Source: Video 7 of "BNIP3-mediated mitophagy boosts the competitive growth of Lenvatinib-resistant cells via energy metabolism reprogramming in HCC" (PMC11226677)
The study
The authors grow human hepatocellular carcinoma cells that are sensitive or resistant to the drug lenvatinib, alone or mixed 1:1, and ask whether one population affects the growth and survival of the other.

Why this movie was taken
By its caption and file order it is one of the cultured-alone controls: Huh7m, sensitive Huh7 cells stably expressing mCherry, with no partner cells. No drug is mentioned for this movie. It is a single panel: a grey transmitted-light image with mCherry (red) overlaid; red only marks the labelled cells and is not a death or metabolism reporter. Imaging started after cell attachment, with a 10X objective, one image every 30 min for 48 h. No clock or scale bar is visible. Unsure: the frames show both red cells and cells without visible red, so labelling may be uneven, or the file may instead be one of the 1:1 coculture movies (Huh7m with unlabelled Huh7 or resistant Huh7R).

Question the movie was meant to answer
How do the cells in this culture grow and survive over 48 h?

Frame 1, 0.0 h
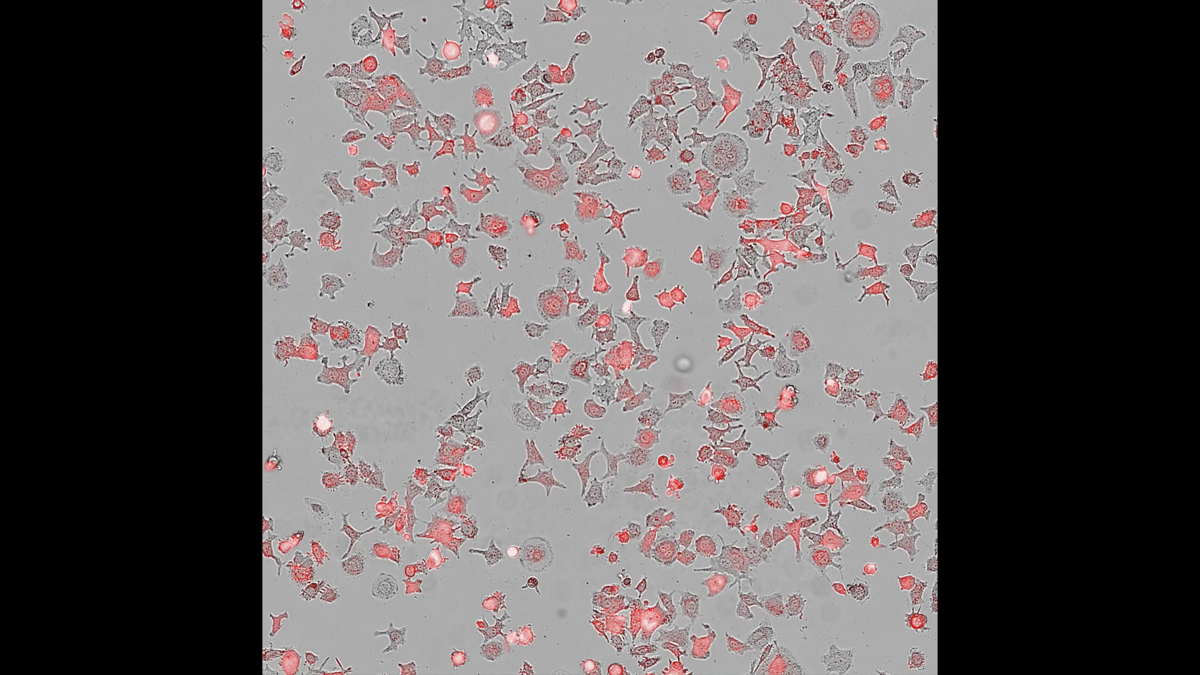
These are Huh7 cells, a human hepatocellular carcinoma line of epithelial origin that grips the dish through integrin adhesions, joins neighbours into islands and divides roughly once every one to two days in rich medium. In other work, Huh7 cells make their own FGF19 and grow poorly when its receptor FGFR4 is knocked down, and lenvatinib blocks this pathway (PMC7935880). No drug is mentioned here, so the movie should probe baseline proliferation and survival, probably without a resistant partner.

The culture has attached but is far from confluent: most cells are flattened singly or in loose clusters, with broad bare substrate between them, so contact should not yet limit growth. Many extend pointed or branched processes, suggesting that they are still spreading or exploring the substrate. A few very large, round, flat cells are probably polyploid giants, which tumour-derived lines often contain (PMC5923373). Scattered compact, bright cells could be entering mitosis, poorly attached or dying; one frame cannot separate these, and only division into two daughters or blebbing and detachment will.

mCherry varies from strong to barely detectable between neighbours of similar shape. Uneven transgene expression would explain this, but so would an unlabelled second population, so low mCherry alone cannot assign a cell's identity, and it says nothing about its health.

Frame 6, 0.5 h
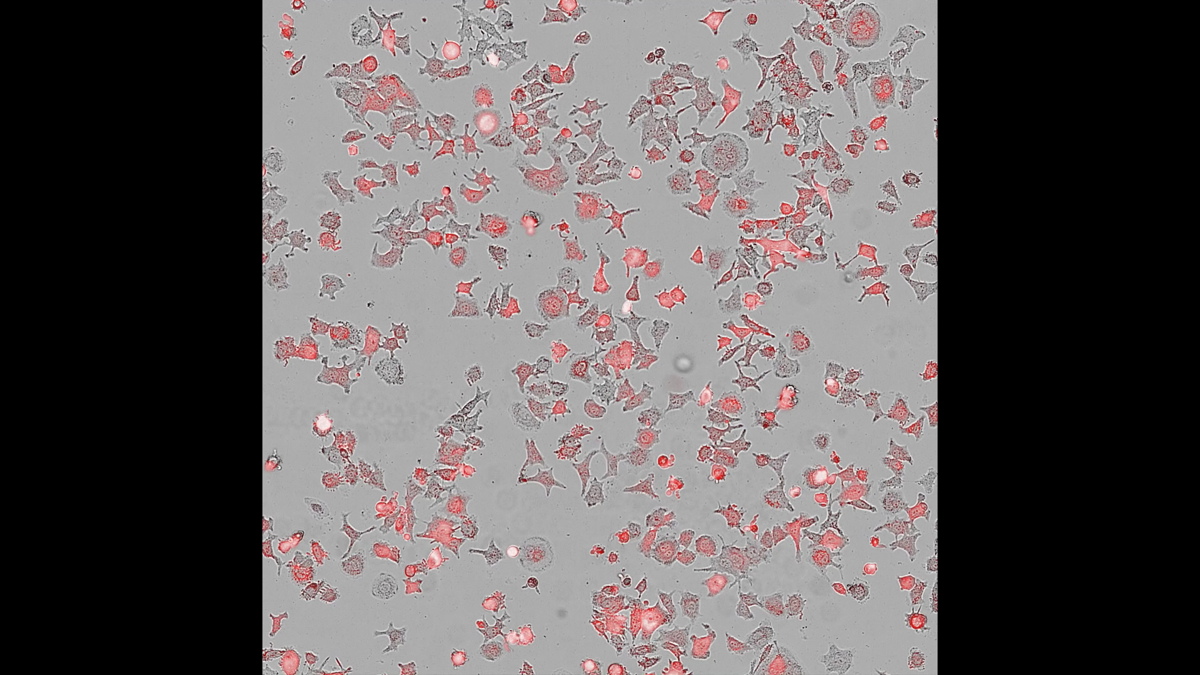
The Huh7 culture shows no detectable change: the same cells keep the same outlines, processes and mCherry levels, and no compact cell divides, blebs or detaches. Even the blurred round body above the focal plane, probably a loose cell, has not drifted. Living cells would normally ruffle their edges at least slightly in half an hour, so this is most likely one acquired image held over several video frames rather than a truly motionless culture.

The interval therefore says nothing about motility, division or survival. In particular, it cannot be used to argue that the compact, bright cells are stalled in mitosis or dead.

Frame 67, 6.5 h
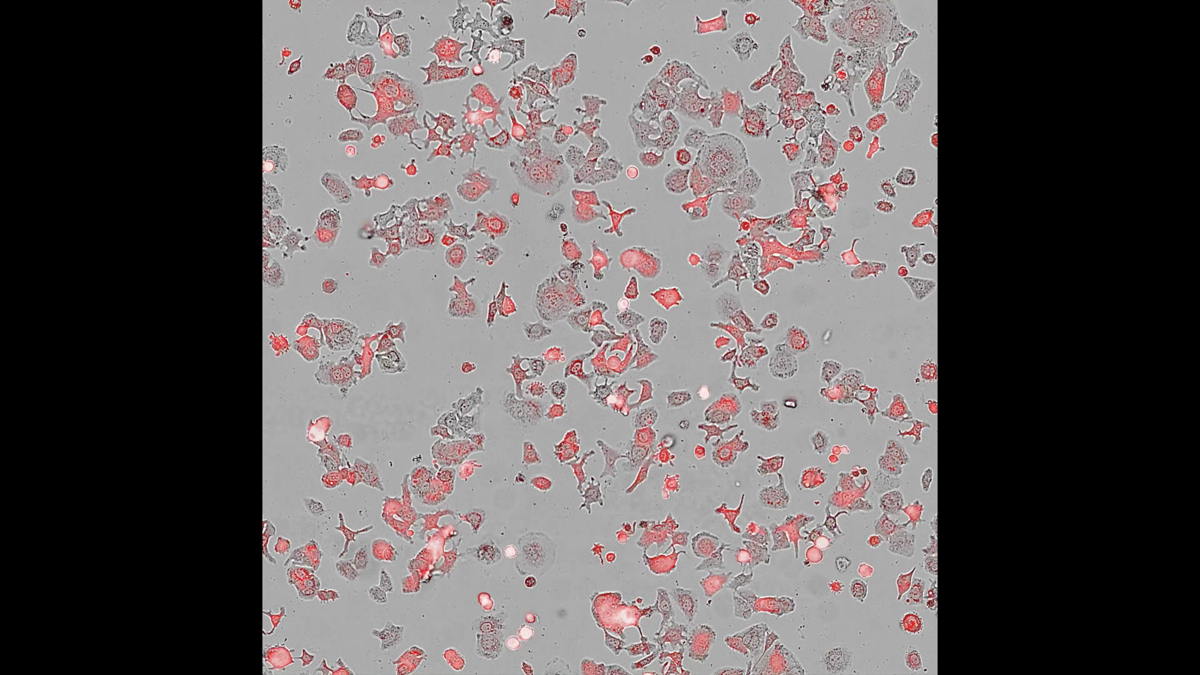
The Huh7 cells first flatten and tighten into islands, then some pull back, with no clear net growth yet. Most flattening occurs by 1.5 h: many spiky cells become broader and smoother, and the blurred, strongly mCherry-positive round cell in an upper cluster spreads onto the dish, so it was alive and poorly attached. Actin-driven lamellipodia and new integrin adhesions probably drive this. The earlier processes may therefore have been retraction fibres from handling or cooling rather than exploration.

Neighbours also join into smoother-edged islands, probably through cadherin contacts. From about 4.6 h some flat cells contract into crescents or thin-armed shapes, opening a gap within one lower island. Stronger actomyosin pull or weakening adhesion could explain this; neither proves death.

One attached mCherry cell right of centre, compact by 3.6 h, looks two-lobed at 5.5 h, then is a single bright sphere at 6.5 h, all without leaving its spot. No two spread daughters appear, so completed division is unlikely; reversible blebbing or an abortive mitosis fits, and neither detachment nor death is seen.

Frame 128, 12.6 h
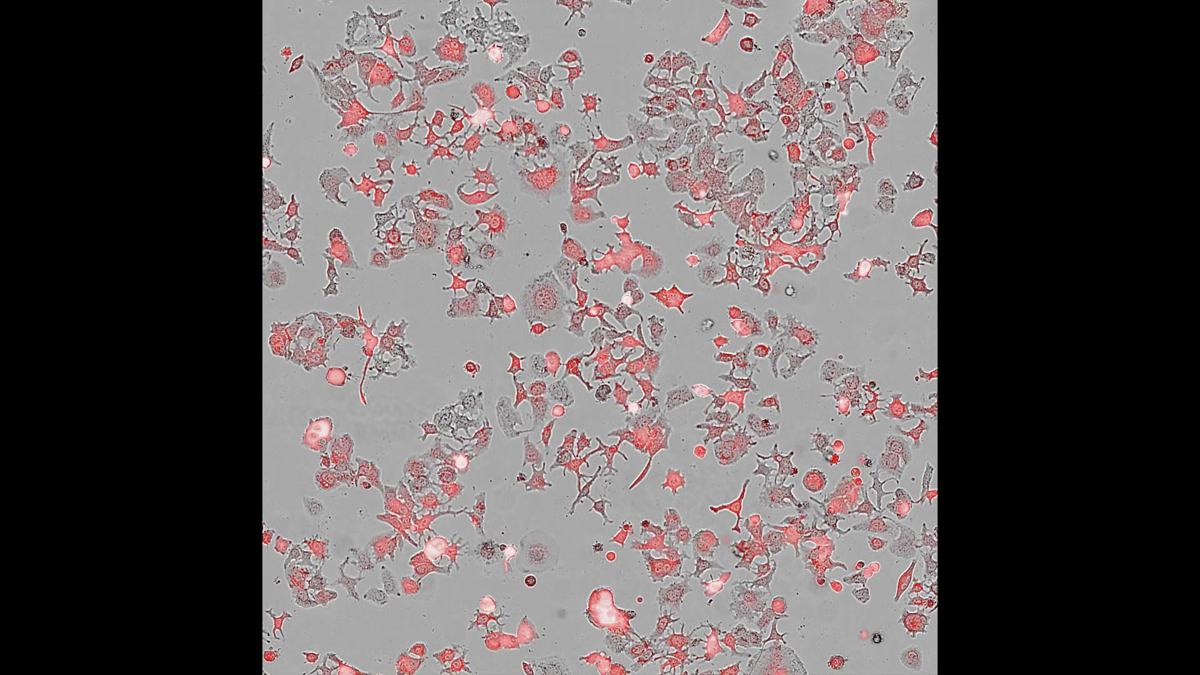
The Huh7 culture is now clearly proliferating, partly through division of its giant cells. Two of these, in the upper islands, draw in their broad margins by 8.5 h and form large mCherry-bright spheres by 9.5 h. By 10.6 h one is clearly multilobed and several smaller cells occupy the other's place. This fits multipolar mitosis, in which a polyploid cell with extra centrosomes probably builds more than two spindle poles; such daughters are often aneuploid and may survive poorly. A smaller central cell becomes two touching spheres at 9.5 h, then two spread daughters, fitting ordinary bipolar mitosis.

Both giants looked weakly labelled while flat but strongly mCherry-positive once round. Cell thickness therefore explains part of the uneven signal, though an unlabelled second population remains possible.

Retraction continues: some attached cells become crescents or thin-armed, opening gaps within islands. Some bright spheres persist for hours, longer than a normal mitosis. The single bright sphere that looked two-lobed at 5.5 h is one of them: it keeps its place and re-elongates at 12.6 h, so it was alive and its long rounding was not death.

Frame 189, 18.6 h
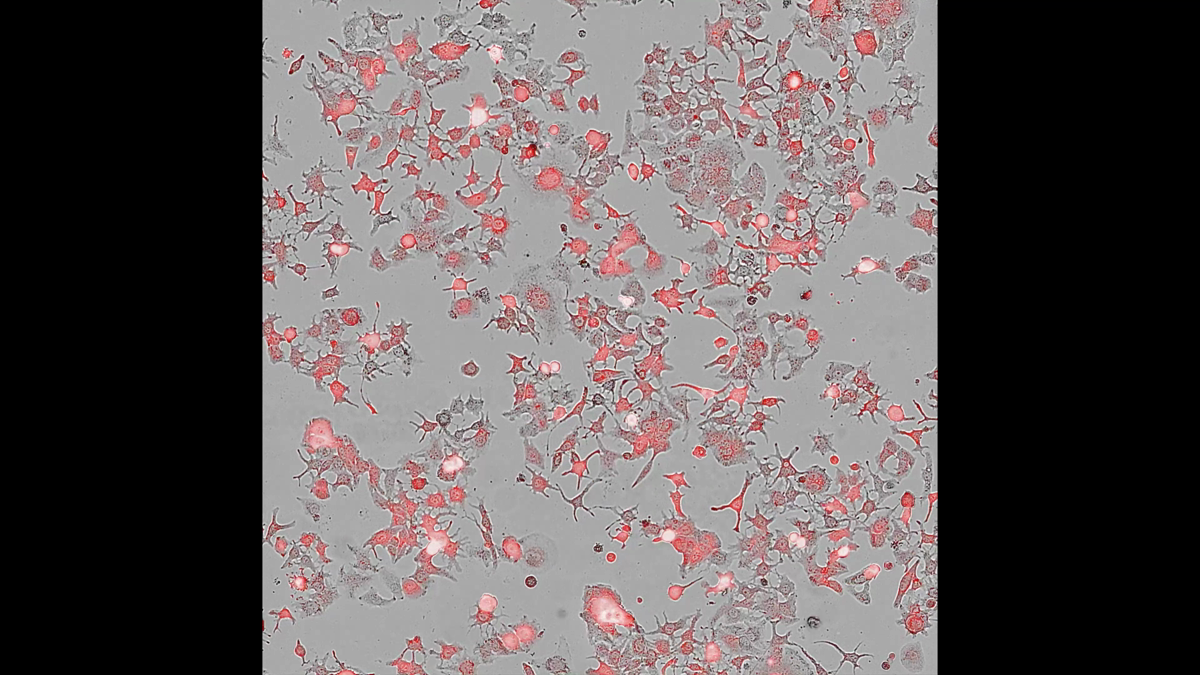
The Huh7 culture is proliferating steadily, mostly through ordinary two-way divisions, and its islands are filling in. One isolated, spiky mCherry cell is still spread at 14.5 h, forms two touching bright lobes by 15.6 h, and has left two flattened daughters by 17.6 h. An upper-left cell rounds by 14.5 h, becomes bilobed at 16.6 h and re-spreads by 17.6 h; two other spheres become touching pairs at 18.6 h. Cortical actomyosin and loss of focal adhesions probably drive rounding, and integrin adhesions then re-form in the daughters.

Those daughters soon grow points of their own, so the starry shape cannot be only a handling artefact, as I suggested at 6.5 h. It probably reflects contraction between a few firm adhesions.

A large sphere near the right side stays round from 14.5 h onward, fitting delayed mitosis or poor adhesion. In the upper-left island a condensed, mottled mCherry body is already present by 13.6 h, darkens over the next two hours and persists to 18.6 h, suggesting that a cell died there, but visible death remains scattered as cell density rises.

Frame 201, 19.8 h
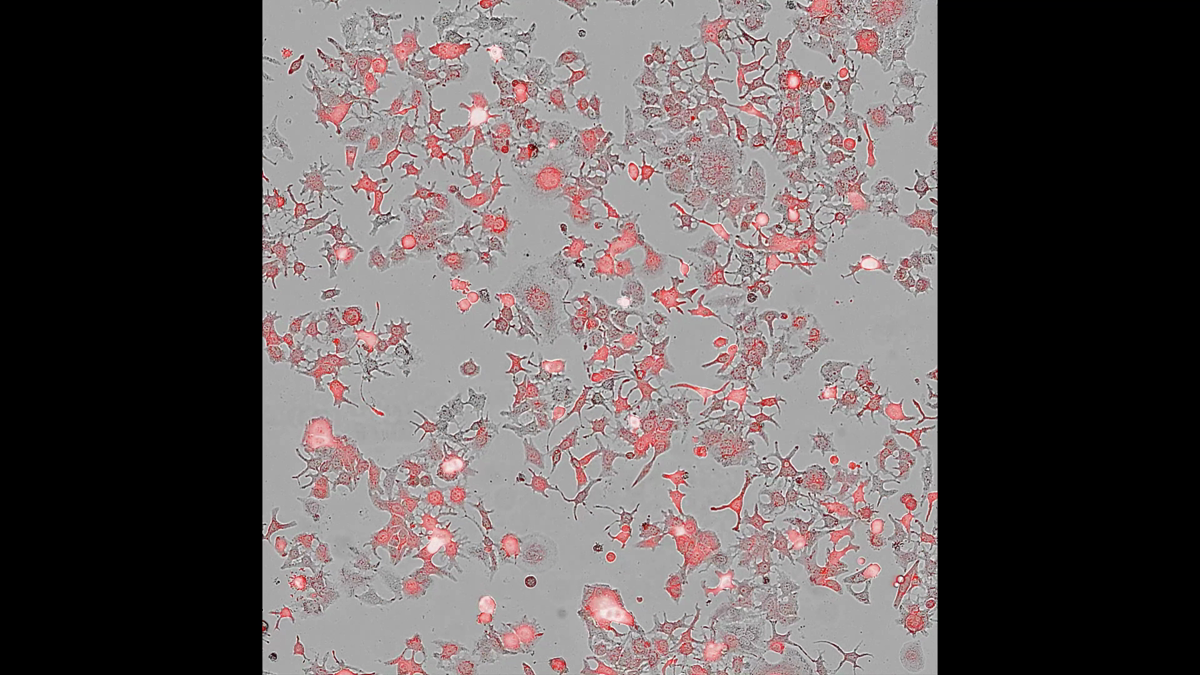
Two neighbouring Huh7 cells enter mitosis almost together and divide within about an hour. In the centre-left of the field, both are spread at 18.6 h, are bright spheres by 19.0 h, and by 19.4 h the lower has become two touching daughters while the upper is lobed and irregular, probably an early re-spreading pair. Such synchrony suggests sisters that inherited similar cell-cycle timing, though chance is possible. Ordinary rounding can thus be brief here, unlike the spheres that persist for hours.

The two touching pairs seen at 18.6 h flatten by 19.4 h, supporting completed division followed by renewed integrin adhesion. A large sphere near the right edge, probably the one noted earlier, becomes angular as it starts to re-spread without visibly dividing, so it was alive.

Death stays scattered: one condensed mCherry cell in the upper-left island turns dark and mottled, fitting degeneration, while a dark, loose body to the right disappears, probably drifting off. Division still seems to outpace visible loss.

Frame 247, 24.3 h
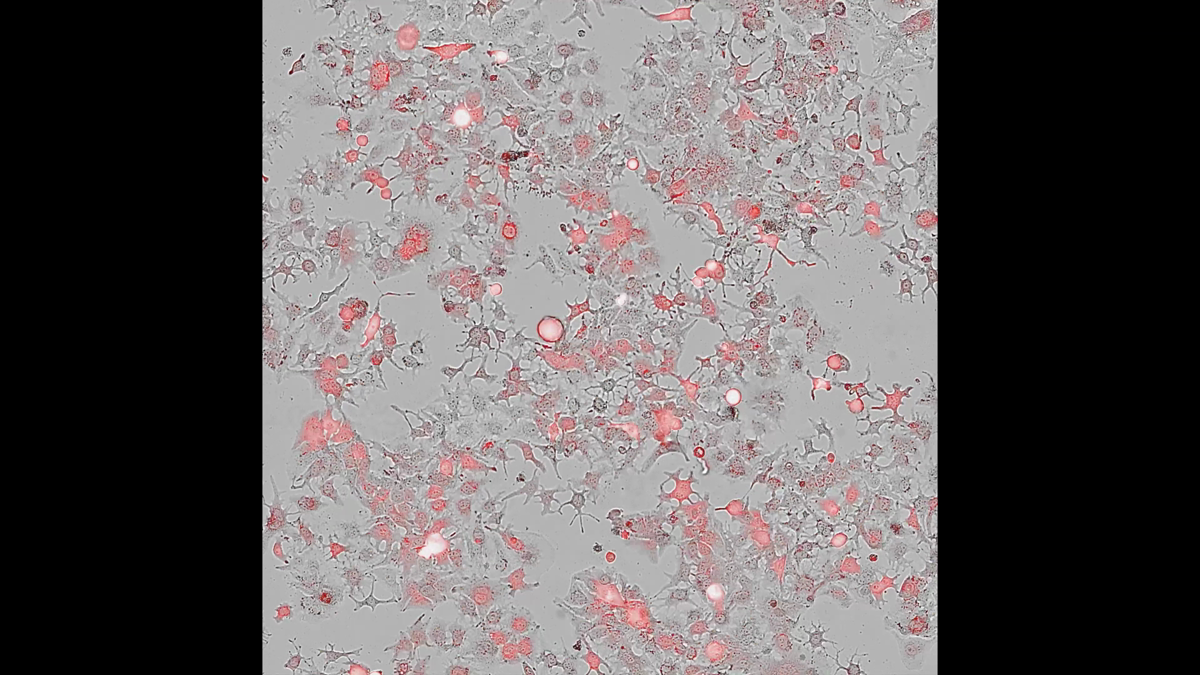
The Huh7 cells change across the whole field in one recording step between 21.5 and 22.0 h: most starry, contracted cells become broad and flat, cell cover jumps from about 70 to 80%, and many cells sit in new places. Ordinary movement here needs many hours to rearrange the culture this much, and the background brightens too, so unrecorded time is likely. The study's other cultures, including Huh7 alone, show a step at the same moment, pointing to an outside cause such as medium, temperature or CO2 handling. Relaxed actomyosin and renewed lamellipodia probably drive the spreading, so the starry state is reversible. Thinner cells probably contribute to dimmer mCherry, but changed imaging may too; it cannot be read as lower expression.

Before the step, an upper-centre giant contracts from flat to teardrop at 20.5 h and taut sphere at 21.5 h; by 22.0 h it has left that spot, its fate unseen. A flat giant in the centre is replaced by a large sphere held by retraction fibres, probably the same cell, which shifts by about its own width and stays undivided at 24.3 h. The left giant is replaced by several wedge-shaped cells, probably multipolar daughters. Dark fragments in the upper-left island mark scattered death.

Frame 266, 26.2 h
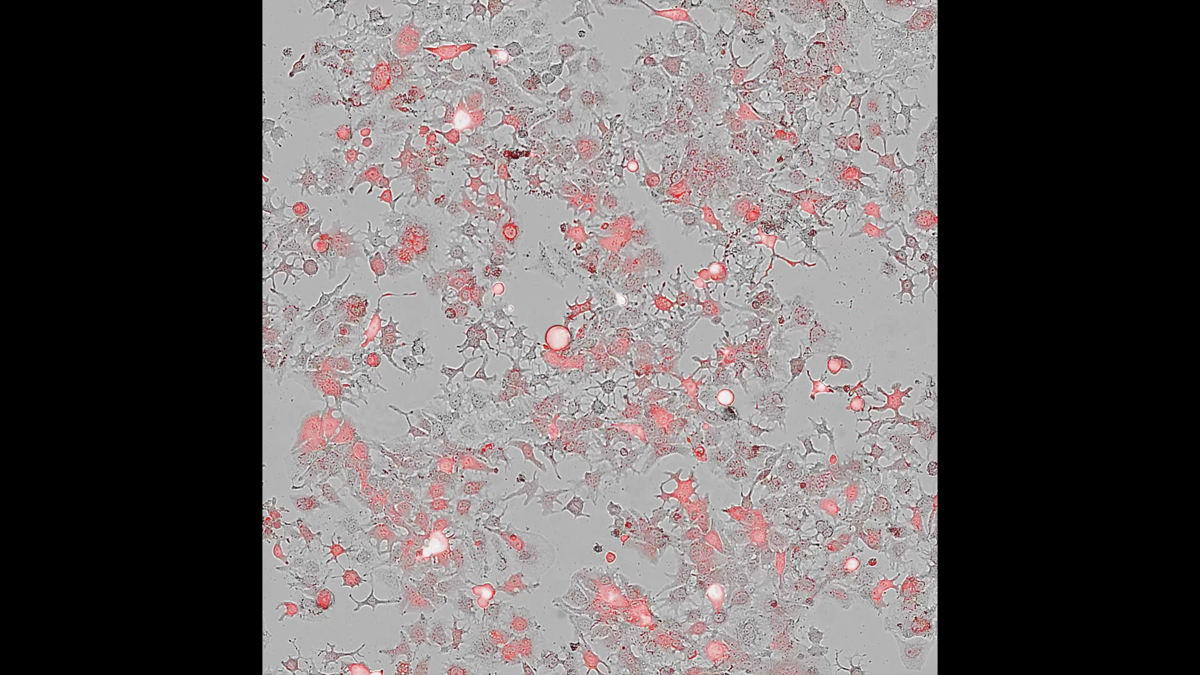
Individual Huh7 cells move through rounding, division and re-spreading while the islands keep most of their ground. In the upper-left island, two touching mCherry spheres flatten into angular cells, fitting daughters that rebuild integrin adhesions after cytokinesis. A cell in the lower-left clearing is a sphere held by pointed attachments at 25.3 h and becomes lobed by 25.9 h. It is probably dividing, perhaps into more than two, but blebbing could look similar until the lobes spread separately.

The giant central sphere stays undivided, now at least four hours after rounding. That weakens the case for an ordinary mitosis and leaves spindle-checkpoint delay, failed division or poor adhesion.

Near the central gap, a thin-armed cell pulls in its long processes by 25.3 h and becomes a compact polygon, probably as actomyosin contraction overcomes its distal adhesions. Close by, a condensed, ring-like mCherry cell collapses into irregular remnants, suggesting death. Visible loss remains scattered; this short interval cannot establish net growth.

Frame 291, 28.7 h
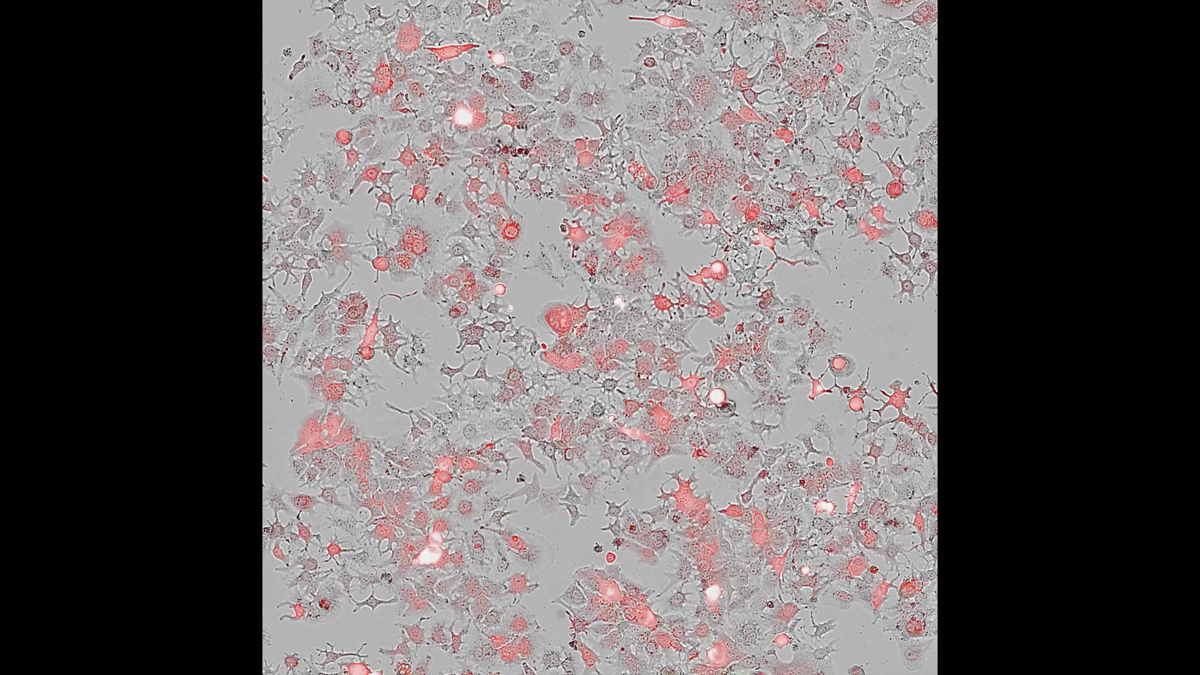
The giant central cell leaves its rounded state without visibly dividing. It is still a taut sphere at 27.5 h, more than five hours after rounding, but by 27.9 h it has collapsed onto the substrate as one broad, mottled cell, and it is still single at 28.7 h. Mitotic slippage or failed cytokinesis would explain this, and either would preserve or raise its ploidy. With no DNA marker, non-mitotic rounding followed by re-attachment remains possible. It clearly did not die, and its mCherry looks weaker mainly because it is thinner.

A smaller cell in the upper centre rounds by 27.0 h and is replaced by two abutting flat cells by 28.7 h, fitting ordinary division. The lobed lower-left cell has flattened by 26.6 h, which argues against lethal blebbing, though its daughters cannot be counted securely.

In the upper-left island, a dark remnant separates into fragments, probably late breakdown of a dead cell. Island cover otherwise changes little, so growth here is gradual.

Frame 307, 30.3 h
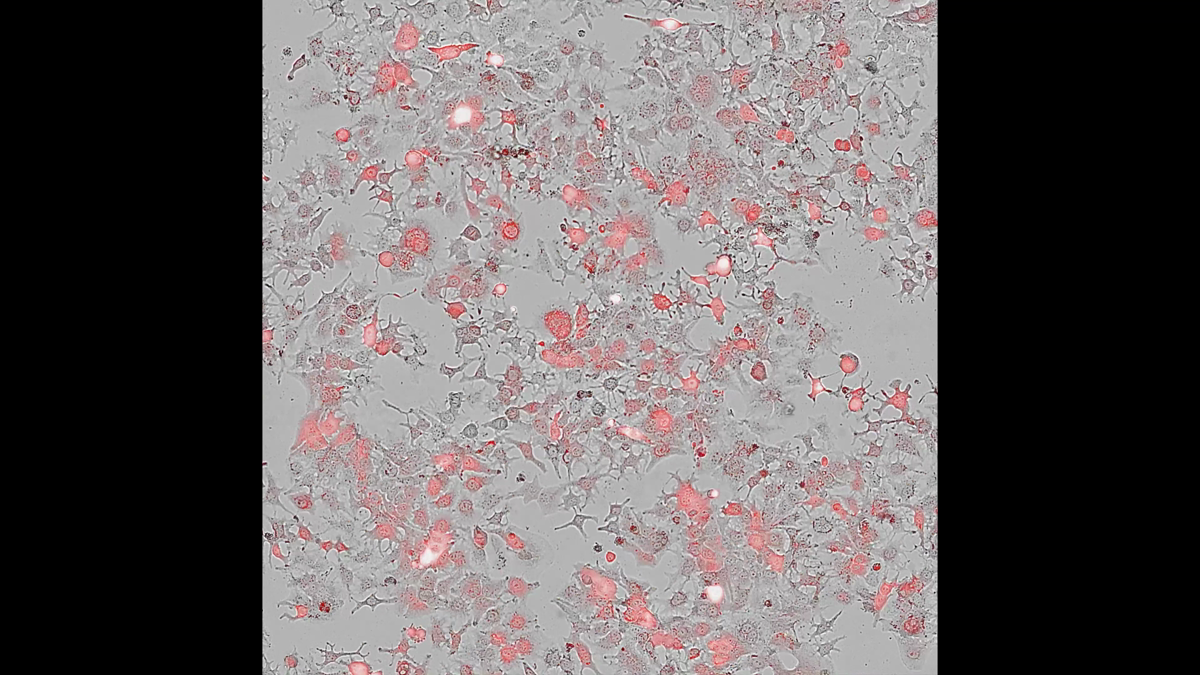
Huh7 cells keep dividing, but one cell is now clearly lost. The mCherry-bright sphere right of centre, taut at 28.7 h, becomes knobbly by 29.0 h and is gone from its spot by 29.5 h, leaving no re-spread daughters there. Blebbing followed by detachment fits apoptosis best, although a loosely attached live cell could also float away. Nearby, a condensed two-lobed mCherry body appears at 29.5 h and turns dark soon after, probably a dying cell or settled apoptotic debris rather than a division.

Elsewhere, a bright cell in the lower-right island flattens by 29.0 h into dimmer, spread cells, probably daughters. In the upper right, a starry cell is replaced by two touching spheres at 30.3 h, fitting fresh bipolar cytokinesis. Several others round up, including a flat cell by the right-hand clearing, but rounding alone does not establish mitosis.

The giant central cell stays attached, single and mottled, so its failure to divide was not promptly lethal. Island cover changes little.

